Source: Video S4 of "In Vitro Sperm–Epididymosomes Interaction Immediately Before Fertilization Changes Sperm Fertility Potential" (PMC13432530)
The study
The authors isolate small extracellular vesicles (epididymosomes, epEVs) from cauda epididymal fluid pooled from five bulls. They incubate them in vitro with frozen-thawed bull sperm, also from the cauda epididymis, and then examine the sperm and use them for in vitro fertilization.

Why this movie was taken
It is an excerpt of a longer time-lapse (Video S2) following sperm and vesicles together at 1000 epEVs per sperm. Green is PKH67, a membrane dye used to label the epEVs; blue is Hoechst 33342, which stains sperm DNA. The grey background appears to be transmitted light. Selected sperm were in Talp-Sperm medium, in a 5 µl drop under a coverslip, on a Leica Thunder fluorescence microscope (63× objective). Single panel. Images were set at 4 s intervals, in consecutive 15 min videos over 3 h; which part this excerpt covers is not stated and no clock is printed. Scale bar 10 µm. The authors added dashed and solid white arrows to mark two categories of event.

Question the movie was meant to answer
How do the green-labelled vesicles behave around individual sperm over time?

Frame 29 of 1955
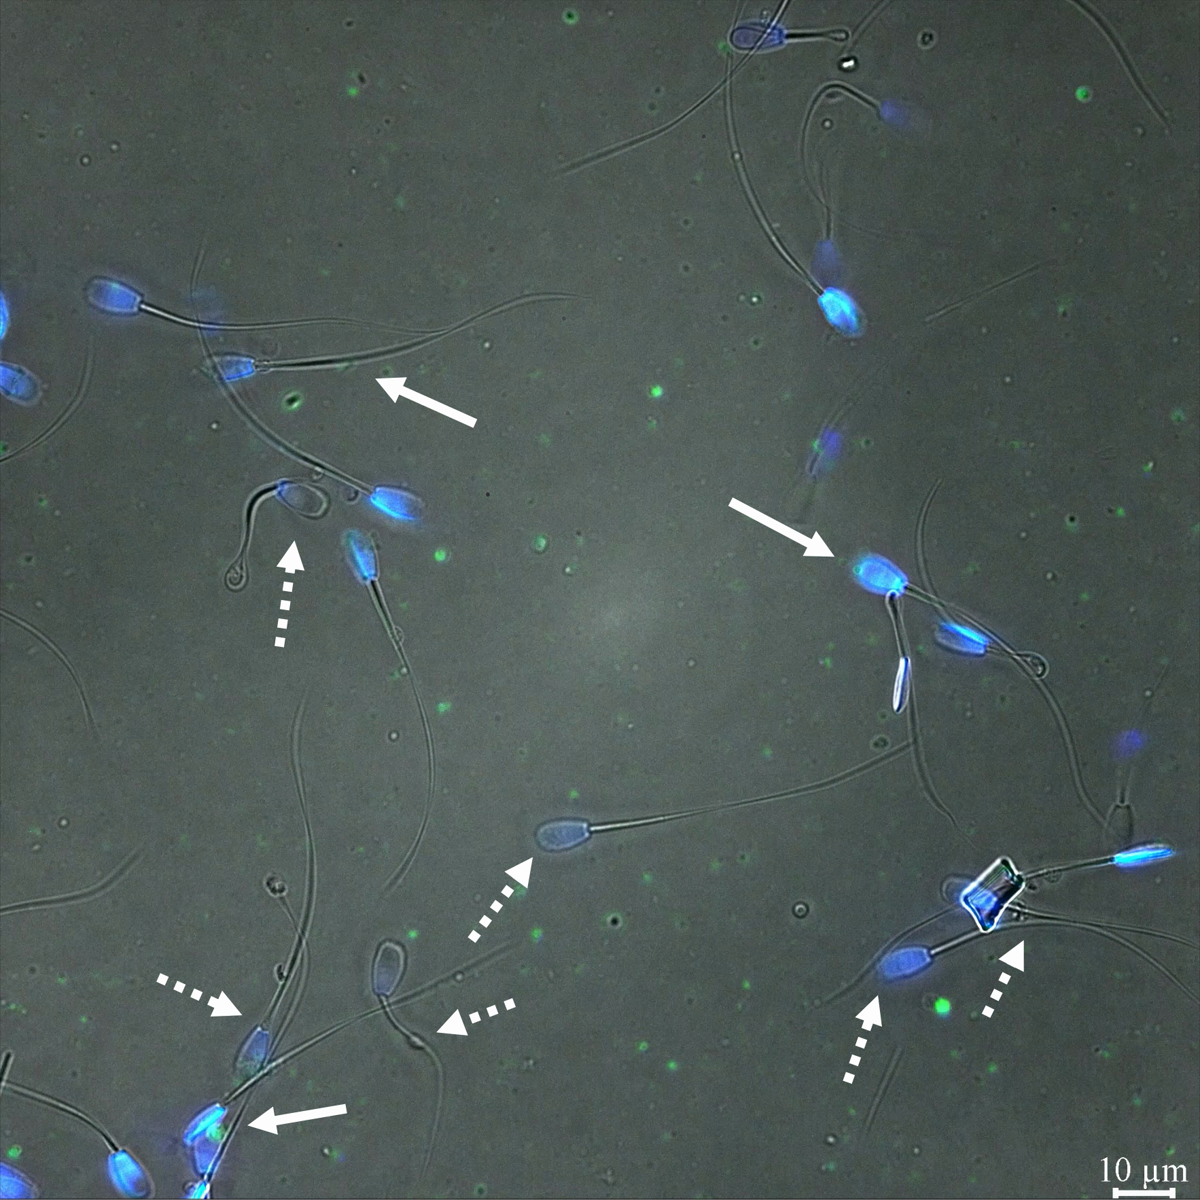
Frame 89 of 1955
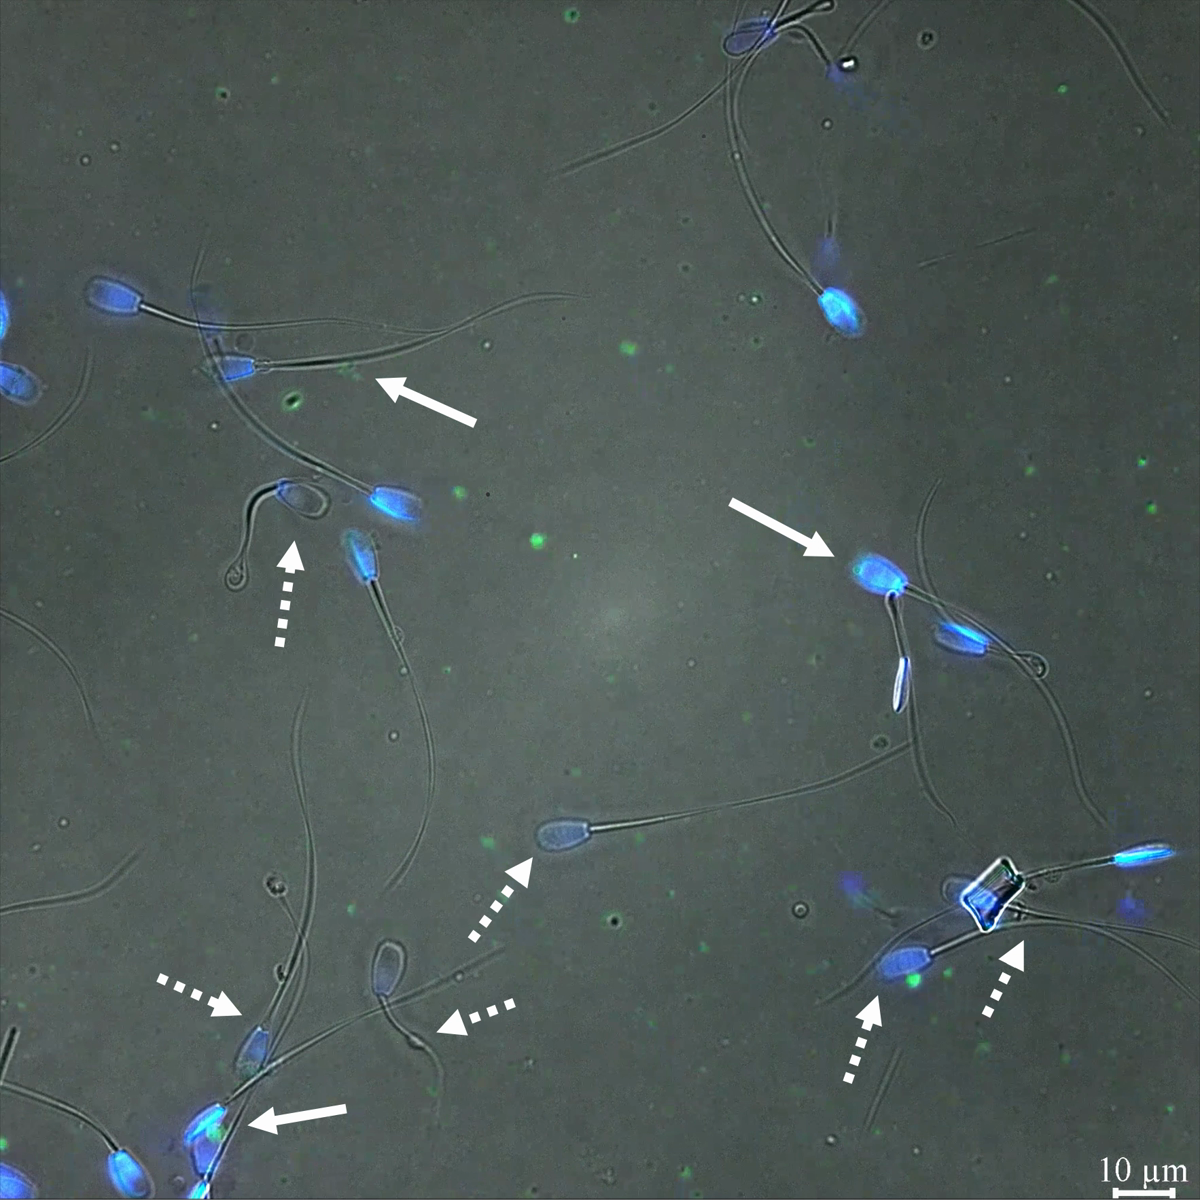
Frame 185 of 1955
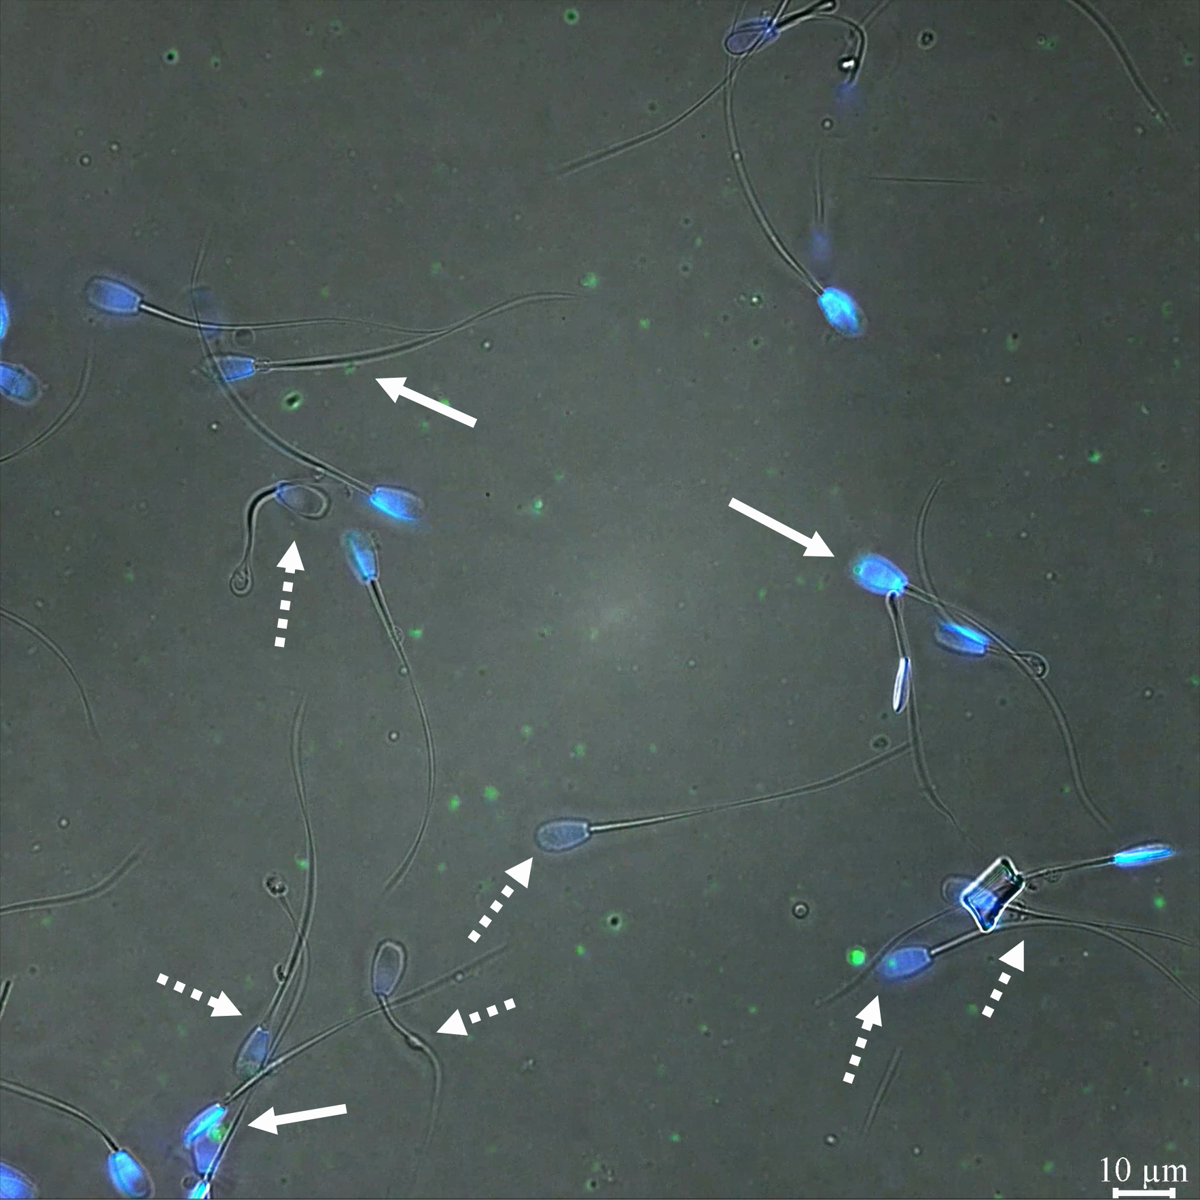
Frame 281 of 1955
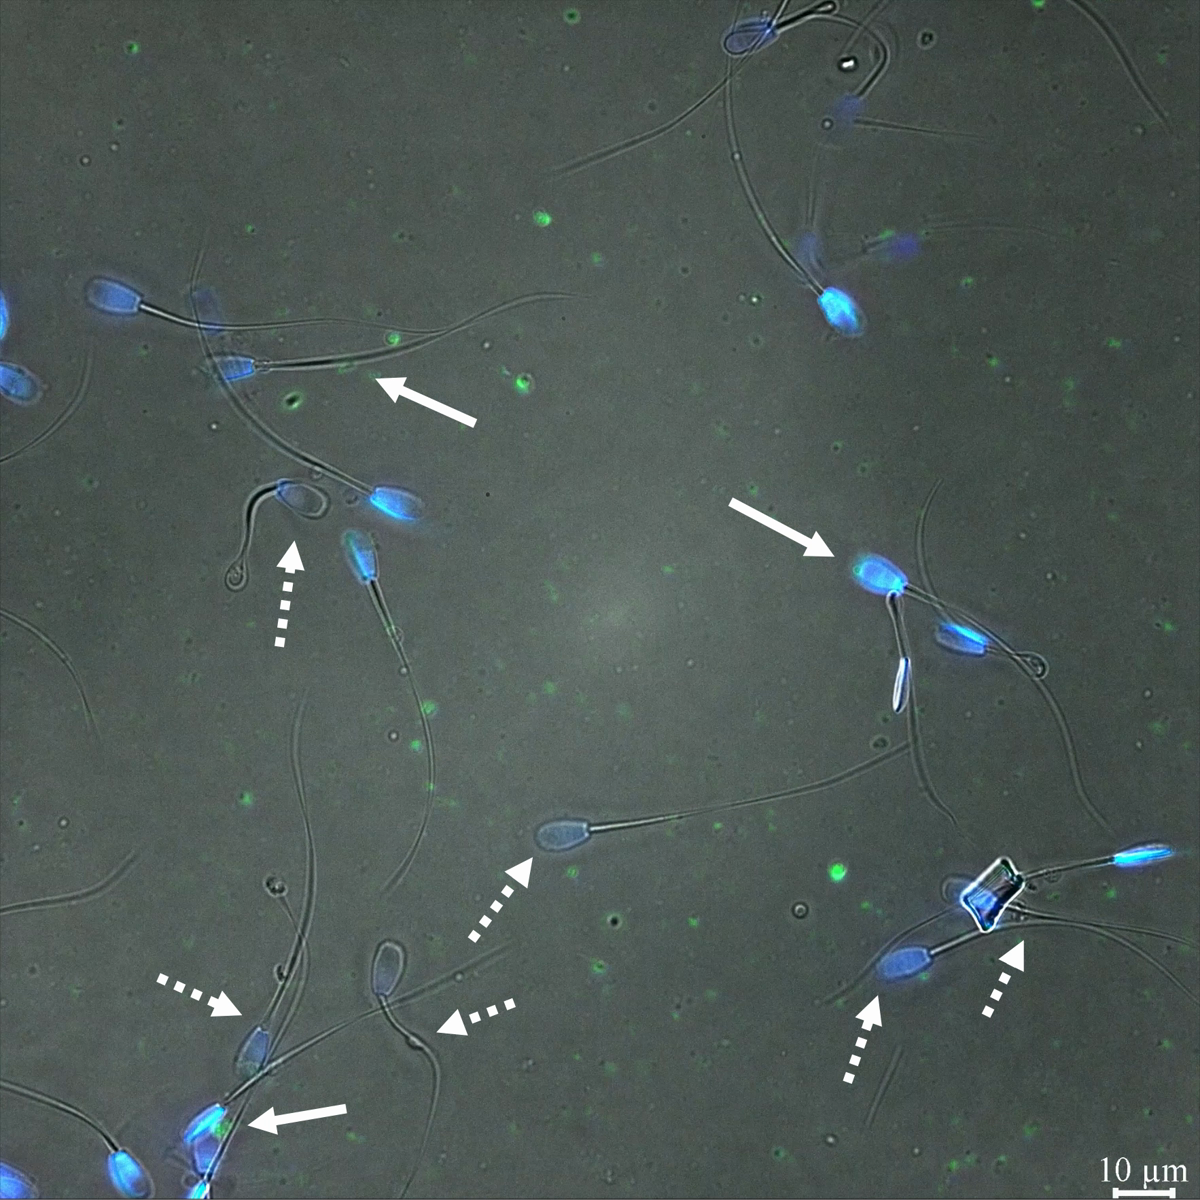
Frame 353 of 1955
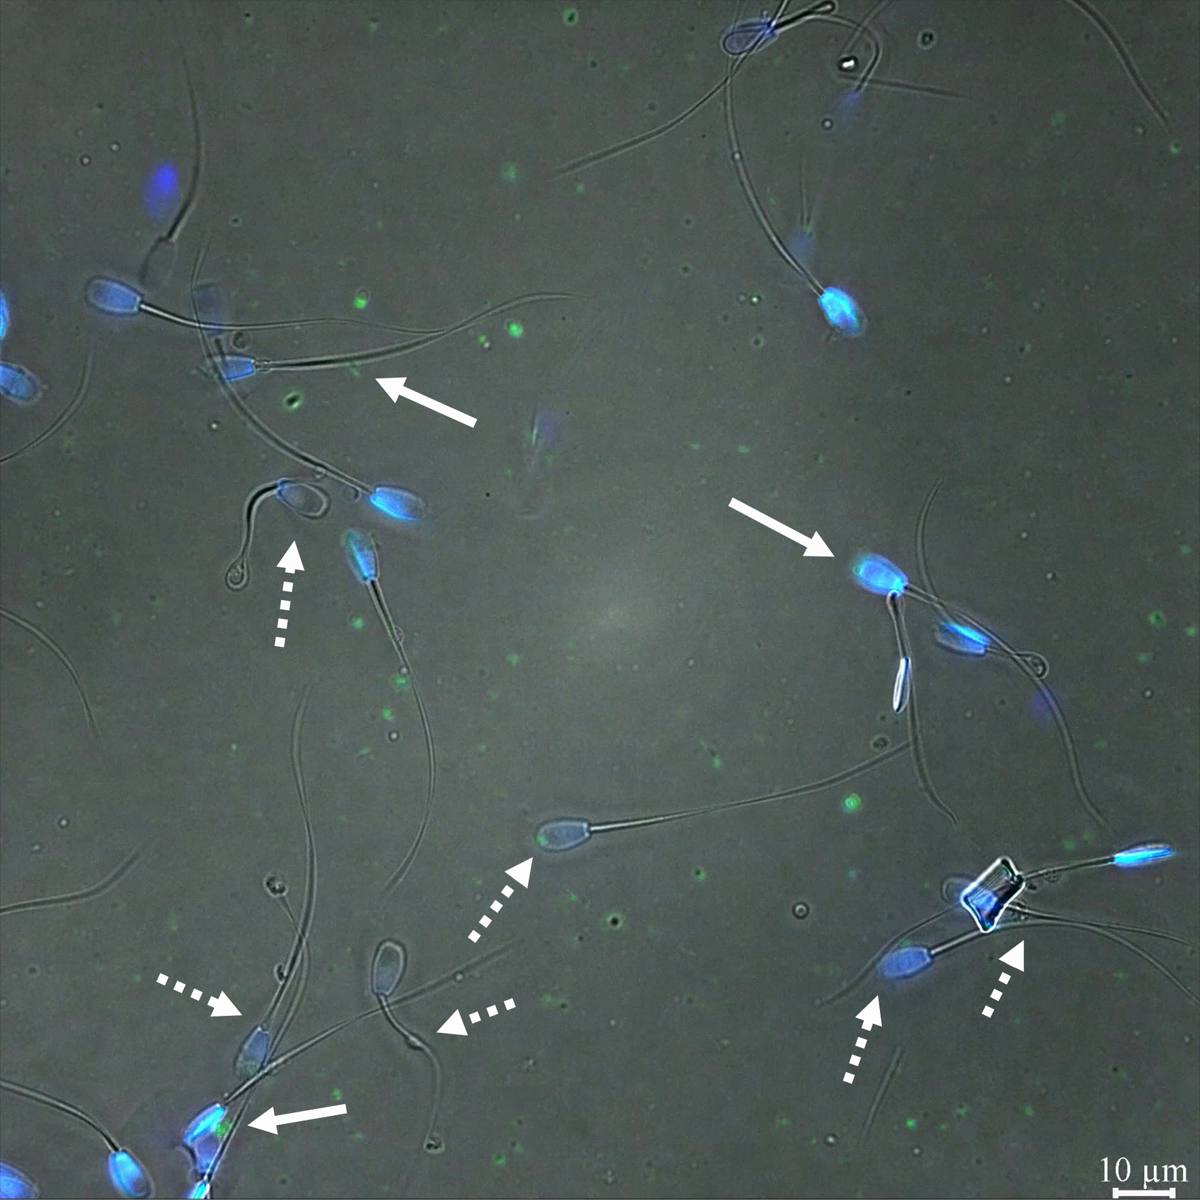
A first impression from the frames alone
The tracked puncta move too smoothly, and are too visible in transmitted light, to be single small vesicles. Seen: bright puncta drift about 1 µm per image along smooth paths, and several coincide with a round body visible in transmitted light. Known: by the Stokes–Einstein relation, a freely diffusing 100–200 nm vesicle in water should wander several micrometres in 4 s. Inference: the followed objects are probably micrometre-scale aggregates or large dye-bearing particles. The transient and persistent contacts may therefore describe aggregates rather than individual epEVs. Single vesicles could be present but unseen, and could behave differently.

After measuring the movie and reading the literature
Tracked green "vesicles" are probably micrometre-sized bodies
In one recording, the free green dots presented as roughly 0.1 µm vesicles drifting past bull sperm jiggle about 35 times less than such vesicles should in water, and bright ones show as round bodies in ordinary light, so the trackable ones are very probably much larger dye-carrying particles.

Limits first. No dye-only or sperm-free movie, post-label size or viscosity reading exists, and S2, S3 and S4 are one recording. What follows concerns trackable free puncta in that field.

The movie is offered as a view of epididymosomes about 114 nm across meeting or passing sperm. In water, such a particle should wander about 8 µm in the 4 s between images and leave focus. The dots do not. The stage is still, while free dots share a flow of about 1.2 µm per image. With each track's drift removed, 83 of 83 clean tracks have diffusion at least 11-fold below expectation; the median, 0.122 µm²/s, is about 35-fold below. Residual displacement grows nearly linearly from 4 to 32 s. S4 gives 0.123, but is not independent. Simulated slow particles are recovered; simulated 114-200 nm ones give no long tracks. A linking-free count finds an excess counterpart within 3.3 µm for 0.77 of moving dots, against 0.03-0.07 for simulated small vesicles. That also means about 23% lack one, and tracking favours slow particles, so a faster minority is possible. The paths jitter; "smooth" overstates it.

Bright dots also appear in transmitted light: 96-100% of bright detections carry texture, against 12-16% at offset points. By eye about 7 of 10 bright examples show a round body, about 3 displaced from the green, which colour bleed cannot explain. Dim dots are less clear, and spot width proved useless.

The median motion means about 4 µm in open water, 1.6 µm with strong wall drag, and 0.7 µm at an assumed 5 cP, where the fastest track would be only 0.22 µm. Rescuing 114 nm needs about 31 cP. Most tracked dots are therefore very probably far larger than one epididymosome. Composition and cause are untested. Staining, albumin quench and pelleting can make dye particles, and the sizing aliquot preceded staining; dye-loaded sperm droplets remain possible.

The dye-only flow control is near baseline, which argues against vesicle-free dye as the main source of sperm labelling. Nothing here touches the embryo result. Only 1 of 6 dashed-arrow passes was tied to a tracked body, and none of the 3 solid-arrow contacts could be sized. So the free dots are weak evidence for how single epididymosomes behave, but persistent binding is not refuted. The same group later raised dye aggregation for controls; what is new is this quantitative case only.

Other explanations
1. Single 114-200 nm epEVs in a viscous medium: needs about 31 cP (114 nm) or 18 cP (200 nm). Talp-Sperm is printed with 200 mg/mL BSA (perhaps a misprint); my assumed 5 cP gives 0.71 µm median, 0.22 µm fastest. Viscosity is unmeasured. About 3% for the typical track.
2. Image interval much shorter than 4 s: would need about 0.11 s; against the stated settings. About 1%.
3. Single vesicles slowed by glass: 35-fold hindrance is implausible for particles carried at 0.3 µm/s. About 1-2%.
4. Tracking selects slow particles: partly true (simulated D=0.49 gives 3 tracks, biased low). The linking-free counts limit this to a minority, not the typical detection.
5. Transmitted-light bodies are codec bleed: explains grid texture, especially in dim puncta, but not displaced rings.
6. Shed droplets or sperm membrane that took up dye: not excluded, about 25%.
7. Spot width as evidence of size: rejected; minimum FWHM about 1.1 µm may be set by chroma subsampling, and static spots are similar (0.9-2.0 µm).

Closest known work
Nearest: PMC13420828 (passages opened), same group's later paper, same PKH67 staining; says green signal in its control 'may be related to dye aggregation'. No particle motion or size in the passages read.
PMC12087298 (passages opened): BSA-quenched PKH26 makes non-vesicle particles; different dye, 10% BSA, no sperm.
PMC7293335 (passages opened): PKH shifts EV mode from ~100 to ~200 nm, dye-only 80-400 nm; much smaller than here, so it supports the kind of artefact, not the size.
PMC8741769 (passages opened): ~5% colocalisation of PKH26 with tagged EVs; aggregates in dye controls.
PMC5699187 (passages opened): dye carried by protein and lipoprotein contaminants.
PMC3681974 (passages opened): bovine epididymosomes with DilC12 on sperm; no free-particle tracking found there.
Left as new: only the application, i.e. using free Brownian motion in this sperm-EV time-lapse to show that the tracked puncta are not single small vesicles.

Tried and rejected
First tracking with a 14 px gate was too tight for the drift (13 moving tracks); replaced by a drift-predicted 20-30 px gate, with median D 0.10-0.12 across gates and thresholds. First detection run returned nothing; redone frame by frame. Raw S4-to-S2 matching failed; high-pass matching worked for 13 of 14. FWHM rejected as a size measure. Expected vesicle number per field dropped because sperm density in the drop is unknown. The persistent spots at the 3 solid arrows could not be sized: stationary spots have no free motion and mostly lie over bright heads. Only 1 of the 6 dashed-arrow sites was tied to a tracked body. My earlier phrase 'essentially all free puncta have a partner' is withdrawn as too wide.

